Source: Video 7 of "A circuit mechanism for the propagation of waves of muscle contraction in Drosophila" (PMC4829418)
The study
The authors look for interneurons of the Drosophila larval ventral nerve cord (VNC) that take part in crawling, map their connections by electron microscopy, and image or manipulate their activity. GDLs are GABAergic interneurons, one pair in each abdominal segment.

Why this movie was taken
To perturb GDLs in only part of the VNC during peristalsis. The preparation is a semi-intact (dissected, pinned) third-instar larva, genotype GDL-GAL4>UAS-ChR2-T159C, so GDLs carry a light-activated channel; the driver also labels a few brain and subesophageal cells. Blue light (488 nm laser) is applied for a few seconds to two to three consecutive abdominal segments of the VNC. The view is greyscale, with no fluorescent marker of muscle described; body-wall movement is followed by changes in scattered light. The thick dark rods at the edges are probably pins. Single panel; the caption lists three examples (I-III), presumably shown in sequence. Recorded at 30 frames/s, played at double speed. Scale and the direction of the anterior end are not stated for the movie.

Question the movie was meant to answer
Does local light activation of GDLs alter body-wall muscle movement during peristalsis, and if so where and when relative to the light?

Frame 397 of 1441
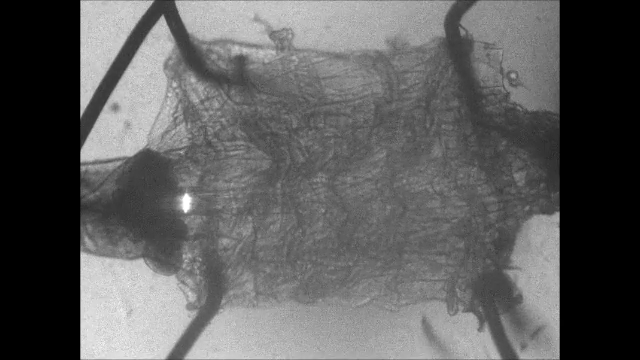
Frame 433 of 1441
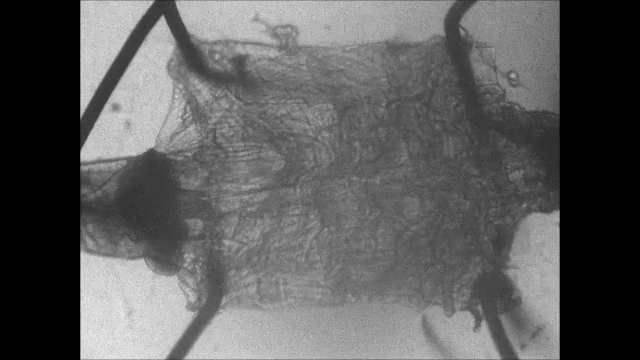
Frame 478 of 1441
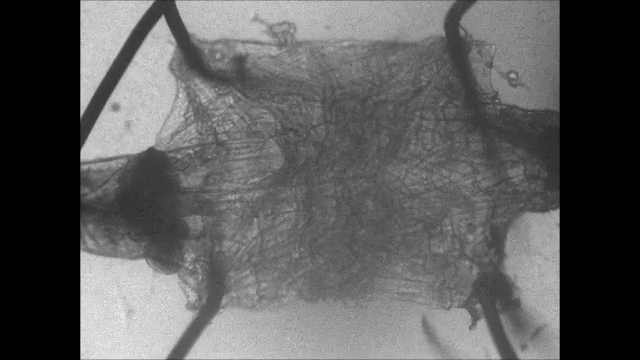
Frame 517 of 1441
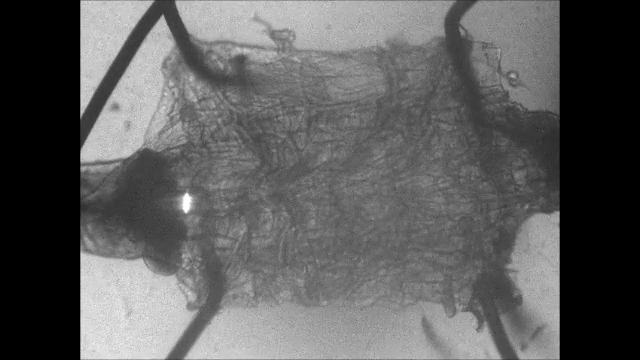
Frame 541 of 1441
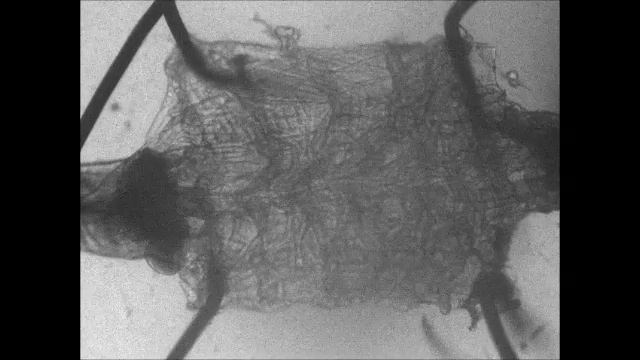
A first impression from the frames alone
The tail starts the next cycle although the previous wave never reached the head. Frames: posterior shortening begins at about 388 and 502, while light is on and the failed band is fading in mid-body. Elsewhere the tail tends to start as anterior segments finish (around 1078, 1192 and 1285), which could suggest that arrival at the head triggers the next wave. The failed waves argue against that requirement. The notes' start-to-start intervals around failures (111-114 frames) lie within the range for completed waves (about 85-156). Inference: a posterior rhythm generator may keep time independently of wave progress, or loss of the forward wave may release it.

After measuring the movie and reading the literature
Tail restarts after a blocked crawling wave
When light stopped two of two crawling waves halfway along one dissected fly larva, the tail still began its next contraction, so no muscle wave had to reach the head first; what set the timing cannot be told, and earlier isolated-cord work already showed that the tail end can cycle alone.

What cannot be settled comes first. The tests that would show what times the restart (blocks at many phases, light without ChR2, motor nerve recording) are not in these files. The one order test I could run went against my first reading: the stalled band is still at its darkest when the tail begins to move (388 and 499), so band loss is not seen to precede, let alone cause, the restart.

The event itself is real, in 2 of 2 failed waves of one preparation. Blue light on the cord (364-400 and 481-520) accompanies two tail-to-head waves that stop in mid-body: front tissue shortens less than in completed waves, and forward motion stops short. Tissue then moves tailward abruptly at 388 and 502. Some of this is probably recoil, because it starts along much of the body at once. But the tail then shortens well below its resting length, darkens and launches another band. Clear shortening below a common level comes at 401 and 523, just after light-off.

So in these two events the muscle wave did not have to reach the head before the tail began again. Whether a silent central wave did so is untested.

The reader's comparison is weakened by the light. Two of its three normal starts, 1078 and 1285, fall on the sample at which light came on, and 4 of 4 long pulses in I and III contain a tail start. Four other starts occurred without light (187, 277, 658, 1192).

Timing is ambiguous. Start-to-start intervals around failures (111, 114) are ordinary, but the range is 90-156. Relative to mid-body passage the restarts are early (33 and 30 frames against 60, 60 and 54), yet one completed cycle, restarted at light-on, also gives 33. By relative spread the previous start is the better predictor (about 21% against 32%), by absolute spread the worse. A clock, release by wave loss, light and mechanics all remain open.

The paper reports the failures and shows the next A5/A4 waves in Fig. 7F2, with no tail trace; Fig. 7 supplement 1 and Fig. 8 supplement 1 add nothing on restart. The general point is known: segments isolated from the front still cycle (PMC4637366; PMC9018013). None of the five other movies opened tests it. What is left is a two-event example after acute block, useful mainly as a prompt for a controlled phase-resetting experiment.

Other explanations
(b) Posterior clock, as the reader inferred (0.25). For: over six starts, time from the previous start has the smallest relative spread (113 +/- 24 frames, about 21%, against 45 +/- 14, about 32%, from mid-body minimum and 22 +/- 18 from anterior minimum). Against: the absolute spread is wider, intervals run 90-156, and starts are too few to choose.
(c) Light itself helps start the tail (0.25). For: 4 of 4 long pulses in I and III contain a tail start, 24, 21, ~0 and ~0 frames after light-on. Against: 187, 277, 658 and 1192 start without light on, and the experimenter may have timed the light to the cycle.
(d) Mechanics: recoil of the stretched tail, then stretch-driven contraction (0.2). For: movement begins at once along x ~250-480. Against recoil as the whole account: the tail goes far below its resting length, darkens and launches a band.
(e) Silent central wave reaching the head: not testable from muscle movement.
(f) Splice or display artefact: rejected; jumps are only title cards and light switching.

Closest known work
Nearest: PMC4637366 (passages opened), Pulver et al. 2015, isolated CNS. After ablating everything anterior to A7 the remnant still gave repetitive calcium activity; with segments anterior to A5 removed, forward and backward waves persisted; 23 +/- 24% of posterior synchronous events led to no wave. Same: posterior cycling does not need head arrival. Differs: ablation in an isolated cord, no acute block.
PMC9018013 (opened): isolated posterior segments burst in oxotremorine; a posterior module is proposed to initiate forward waves. Differs: drug-driven, no blocked wave.
PMC3247229 (opened): focal silencing at the wave front halts the wave, which resumes there. Differs: no tail restart in the passages read.
PMC10409504 (opened): interwave phase varies with speed. PMC3616270 (opened): model with waves started by external drive to A8.
Left as new: only that, in two acute mid-body blocks in a semi-intact larva, the next tail contraction follows at an ordinary interval.

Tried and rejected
Withdrawn: my earlier claim that restart follows band collapse better than a clock. Band darkness peaks at 388 and 499, so fading does not precede the tail, and relative spread favours the previous-start reference. Withdrawn: example II as evidence that a held wave suppresses restart; the posterior edge of the view is still during the hold (mean movement at most 0.08 px per sample), but the tail itself may lie outside it and it appears to be a different view or preparation. Fixed threshold on the light spot missed all pulses and was replaced. Video 1 delays by threshold were fragmented by jitter. Video 5 event not counted. Frames not converted to seconds because frame handling at double speed is unstated.

